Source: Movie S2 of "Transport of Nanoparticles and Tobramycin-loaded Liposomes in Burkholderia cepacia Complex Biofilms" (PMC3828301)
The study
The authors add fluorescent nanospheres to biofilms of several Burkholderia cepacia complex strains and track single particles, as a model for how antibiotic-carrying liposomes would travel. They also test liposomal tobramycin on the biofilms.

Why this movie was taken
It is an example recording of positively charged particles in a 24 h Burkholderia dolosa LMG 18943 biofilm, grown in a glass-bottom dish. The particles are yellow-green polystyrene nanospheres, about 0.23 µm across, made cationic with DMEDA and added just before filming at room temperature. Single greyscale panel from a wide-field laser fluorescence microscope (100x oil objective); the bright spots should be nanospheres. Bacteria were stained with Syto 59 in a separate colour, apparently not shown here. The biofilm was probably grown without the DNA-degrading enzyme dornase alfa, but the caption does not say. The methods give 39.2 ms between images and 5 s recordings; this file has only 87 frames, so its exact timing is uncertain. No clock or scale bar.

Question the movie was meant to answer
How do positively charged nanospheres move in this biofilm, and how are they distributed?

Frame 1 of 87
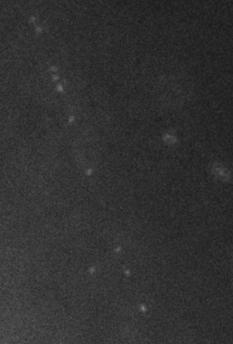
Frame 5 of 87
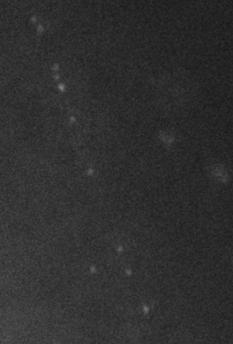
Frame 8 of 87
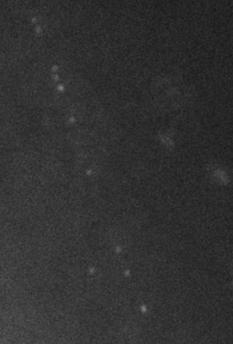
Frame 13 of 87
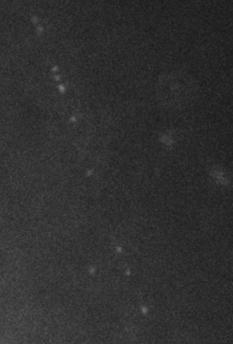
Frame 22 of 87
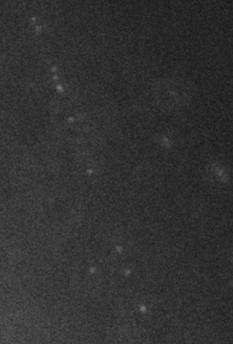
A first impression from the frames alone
Ten of the eleven persistent sharp spheres lie close to one straight line crossing most of the field. Seen: the line of the seven-sphere file, extended downward, passes within about half a spot's width of three lower spheres. It runs for roughly fifty spot widths, and only the left flanking sphere of the cluster is clearly off it. The notes treated the lower spheres as a separate group that only roughly continued the file. Inference: the cationic spheres probably decorate one long linear structure, such as a matrix strand, a bundle of extracellular DNA or the edge of a cell cluster. If so, capture sites in this biofilm are linear and sparse, so cationic carriers would load unevenly. A scratch in the glass or a deposition line could also align them, and the line was picked out after seeing the data.

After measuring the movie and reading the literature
Positive beads line up on a biofilm fibre
Ten of the eleven sharp beads in this one movie lie on one nearly straight line, probably because they are stuck to a long matrix fibre that is not itself visible, which is what the paper already says the movie shows.

What cannot be tested comes first. There is no bacterial channel, fibre stain, z-stack, bare-glass field or dornase-treated movie, so the object under the beads is never seen.

The first reader's observation is right. In one Burkholderia dolosa field, 10 of 11 sharp persistent cationic spheres lie on one straight line 309 px long, with an rms residual of 1.06 px; the eleventh is 32.7 px away. None of 5,000 uniform or 20,000 clump-preserving layouts matched this, even when each could drop its worst sphere. The line is unchanged from first to last frames.

The paper's only other movie, of B. cenocepacia, also shows a file. Six of its 27 sharp spots fit a line with rms 0.38 px, after which the file bends. I picked those spots after looking. Tested fairly against clumped layouts, that file's straightness is only marginal (p 0.04 to 0.20), so the repeat is suggestive.

What lies under the line is inferred. No strand shows between beads, and the background rises gradually to one side without a sharp edge. Motion gives some help. In the B. cenocepacia movie, file pairs closer than 60 px move together more than off-file/on-file pairs at the same separation (0.94 against 0.52 along the file, 0.79 against 0.58 across it; 6 and 5 pairs). Localisation noise is too small to explain this. Sideways correlation falls to 0.25 at long range, along-file correlation to 0.69. That resembles a flexible string. In the B. dolosa movie sideways correlation also falls with distance (p=0.01) and bending exceeds rigid motion. Against this, its single off-line sphere shares most of the movement, and along-line correlation falls too (p=0.0006). A common gel or stage motion is therefore not excluded there.

I judge a matrix fibre about 85% likely. DNA is the leading candidate on the authors' enzyme data, but in this species the enzyme raised mean alpha (0.35 to 0.53) and not mean diffusion (0.25 to 0.19). That carriers would load unevenly was not tested.

This is not new. The source paper says cationic nanospheres interact with fibre-like structures, likely eDNA, and cites both movies as confirmation. Strings of eDNA are known in B. cenocepacia. Figures 1-3 and Tables 1-2 plot no positions. What remains is a measured straightness, a chance test and a tentative hint of string-like motion. Interest is low.

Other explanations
Chance alignment chosen after the fact: rejected for S2, 0 of 20,000 clumped layouts; not firmly rejected for the S1 file alone (p 0.04-0.20). <1% for S2.
Scratch or pattern on the glass: beads fixed to glass should move rigidly together; S2 shows bending beyond rigid motion and S1 spheres shift relative to each other. No bare-glass control or z-stack. About 5%.
Edge of a cell cluster: background brightens gradually leftward with a modest shoulder in some segments and no sharp step; an edge straight within 1.8 px over 309 px is unlikely. About 7%; the Syto 59 channel would settle it.
Deposition by flow or drying: beads were added in liquid just before filming. About 3%.
Non-DNA fibre (polysaccharide or protein): not excluded; about 25% of the total, inside the 85%.
Common gel or stage motion as the cause of correlated movement: not excluded in S2; does not explain the alignment.

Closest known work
PMC3828301 (opened, source): same movie, same claim that cationic spheres bind fibre-like structures, probably eDNA. Left as new: only the measured straightness, the chance test and a tentative string-like motion.
Its reference 26 is credited with first seeing this; searched by title from memory, not found, not opened.
PMC7864955 (passages opened): 200 nm cationic and anionic beads in Pseudomonas and MRSA biofilms, cationic slower in PAO1; no files of beads in the passages read.
PMC10710452 (passages opened): B. cenocepacia H111 cells on the surface embedded in strings of eDNA; same kind of linear DNA, no cationic beads.
PMC3682984 (abstract opening only): eDNA and DNABII proteins in B. cenocepacia biofilm; not opened.

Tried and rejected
Visible strand: none. Sharp background step: none, gradual rise with a modest shoulder. Localisation noise as the cause of weak off-line coupling in S1: rejected, fit-based noise is 0.04-0.16 px against motion of 0.4-1 px. Straightness of S1 against clumped layouts: weak, p 0.04-0.20; against uniform layouts p 0.003 or less. S1 coupling against random sets of eight spheres: along p=0.0004, across p=0.03, but file spheres also lie near each other, so this test is confounded by distance. One sphere I first called off-line in S1 (489,185) couples along the file at 0.68 and may lie on the bent continuation; it was left out of both groups in a check's pair comparison. S2 off-line sphere not separable by motion. No lengths in micrometres: no pixel size in the passages read.

